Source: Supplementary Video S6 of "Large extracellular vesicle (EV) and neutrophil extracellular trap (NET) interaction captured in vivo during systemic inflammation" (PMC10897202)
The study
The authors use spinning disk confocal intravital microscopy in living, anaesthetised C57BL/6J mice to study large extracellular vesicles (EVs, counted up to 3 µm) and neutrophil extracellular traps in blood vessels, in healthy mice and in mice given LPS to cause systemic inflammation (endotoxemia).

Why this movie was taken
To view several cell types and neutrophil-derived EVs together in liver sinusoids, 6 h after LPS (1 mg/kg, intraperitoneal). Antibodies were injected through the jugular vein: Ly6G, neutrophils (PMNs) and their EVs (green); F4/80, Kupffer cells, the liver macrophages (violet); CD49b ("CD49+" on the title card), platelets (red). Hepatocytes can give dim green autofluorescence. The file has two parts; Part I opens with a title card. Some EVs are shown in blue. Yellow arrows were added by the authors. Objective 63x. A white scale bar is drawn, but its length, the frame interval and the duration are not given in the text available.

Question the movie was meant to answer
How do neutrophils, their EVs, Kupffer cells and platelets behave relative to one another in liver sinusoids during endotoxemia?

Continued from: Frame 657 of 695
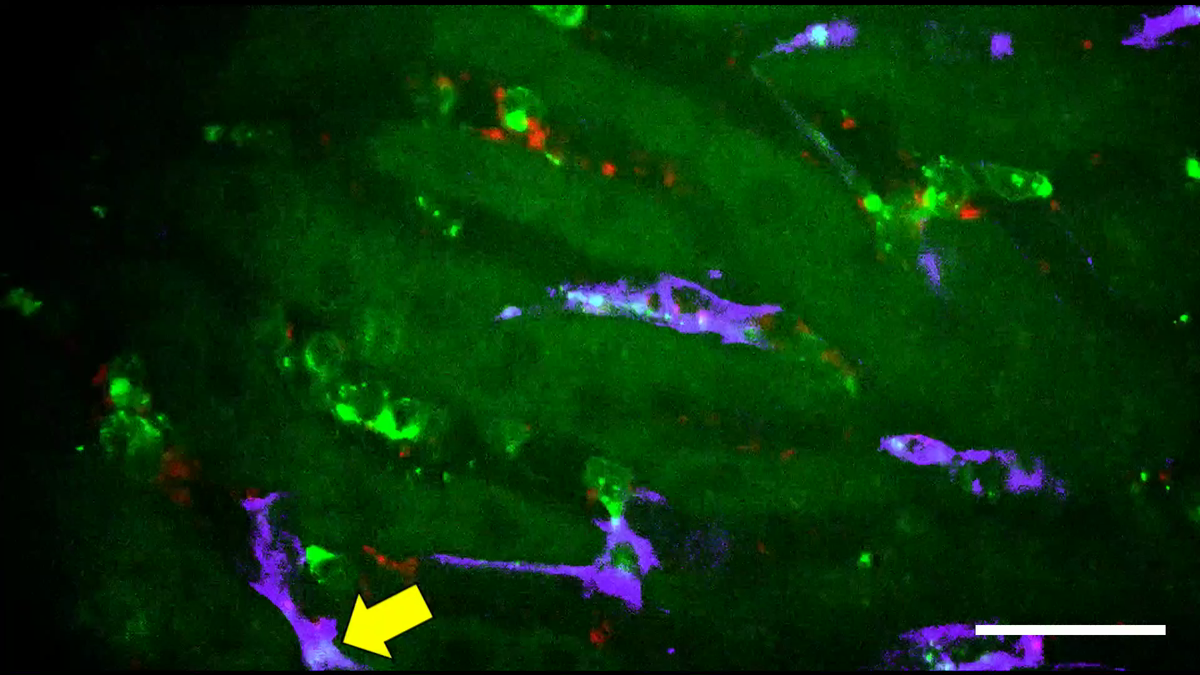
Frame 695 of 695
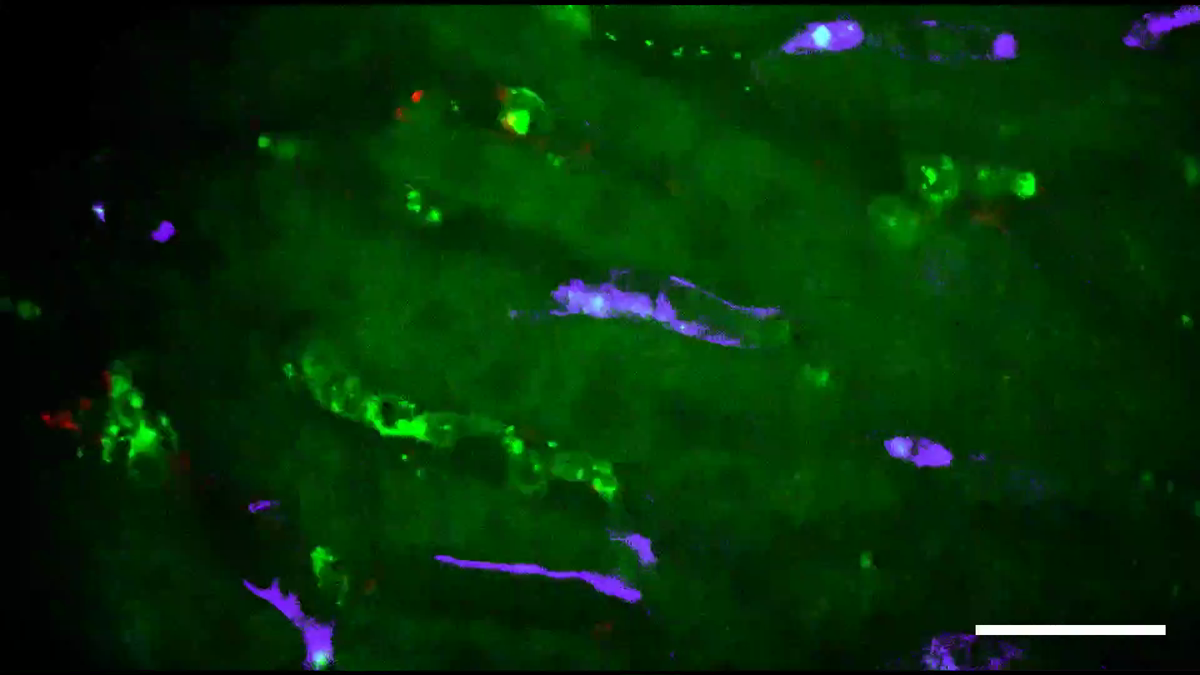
The neutrophils are crawling along the sinusoid while some Kupffer cells hold their Ly6G cargo unchanged. The neutrophil on the branched Kupffer cell leans away and elongates steadily toward its neighbours, its Ly6G-bright end trailing, until it joins them in a nearly continuous file. The beaded row I thought might be shedding is part of this file, so shape change is the better reading. Chemokine gradients or neutrophil-derived LTB4 could drive such alignment, though neither is tested here.

The authors mark a compact Kupffer cell whose Ly6G patch stays at one end. The round Ly6G body in the previously marked Kupffer cell of the upper channel is undiminished. The central macrophage keeps a patch at the same end, but it shrinks and dims along with F4/80, while the cell's far arms flank a faint neutrophil outline, probably an embrace. Persistence in the first two supports stored or tightly held vesicles, but the movie ends without showing entry.

The row of Ly6G spots in the upper channel returns in its earlier positions, so it is anchored and had only left focus. Kupffer processes and many platelets fade together, so a depth shift may explain much of their loss.

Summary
Six hours after LPS, liver sinusoids act as a trap: Kupffer cells provide a fixed scaffold, while neutrophils lodge, reshape and crawl among attached platelets. In the first view (frames 169–289), mixed clusters persisted. One neutrophil moved along its channel with its Ly6G-bright end behind, and that end frayed into beads that stayed where it had been (frames 201–227). These joined a row that faded, then returned in the same positions (frames 269–289).

In a second view (frames 291–409), a large Kupffer cell kept a neutrophil at one end while its platelet signal vanished, and a Ly6G ring appeared within its F4/80 area. A bright strand parted from that neutrophil and was drawn in toward others crowded at a junction.

In Part II tissue (frames 579–695), several Kupffer cells held Ly6G bodies, while neutrophils gathered into a file. Platelet-positive area fell by about three quarters or more within each view. As this repeats each time, bleaching and depth probably contribute, so it should not be read as a response to LPS. Vessel-wall adhesion and chemoattractants probably shape this behaviour, but neither was tested.

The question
The movie answers it partly. Neutrophils keep contact with platelets and Kupffer cells (frames 169–239 and 335–409). One neutrophil stayed on its Kupffer cell after platelets disappeared (frames 337–409), but the field-wide platelet decline prevents comparing turnover rates. Neutrophils can still reshape and move (frames 199–239 and 621–695).

Small Ly6G-positive bodies, probably vesicles, occur in trails and within Kupffer outlines (frames 315–409 and 579–695). Membrane being left by a withdrawing neutrophil rear is seen (frames 201–227). Retention is clear in one marked Kupffer cell, whose compact body is unchanged from frame 579 to 695; in the central macrophage the overlap shrinks. Entry is never seen, so engulfment is supported but unproven against tight surface binding or antibody uptake. This movie has no healthy-mouse view. In the paper's Video S4, Ly6G particles also lie beside neutrophils in healthy livers, so shedding itself need not be caused by LPS.

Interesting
First, Ly6G-positive spots form stationary rows (frames 203–227, 269–289, 625–635 and 667–695), and part of the first row comes from a retracting neutrophil rear. This resembles the migrasomes and beaded retraction fibres reported for neutrophils [PMC11473597]. I am confident of the deposit and the anchoring, but not of the name. Faster volumetric imaging with a membrane or tetraspanin reporter could tell, with and without CD44 blockade, since CD44 dominates neutrophil adhesion in endotoxemic sinusoids [PMC4330908].

Second, platelets often gather at the Ly6G-bright, trailing end of neutrophils (frames 223–227, 373 and 409). This could reflect capture by PSGL-1 clustered at the rear. Confidence is low to moderate, because platelets sometimes dot the whole edge. PSGL-1 labelling during tracking, plus P-selectin blockade, would test it.

Third, Ly6G cargo is uneven: it sits at one end or the base of some Kupffer cells, others show little, and it fades in some while staying constant in another (frames 579–695). This could mark a local phagosome store, loss of surface-held material or a shift in depth. I am moderately confident of the pattern, not its cause. A phagosome or acidification reporter, with isotype and Fc-block controls, would distinguish storage from surface binding.

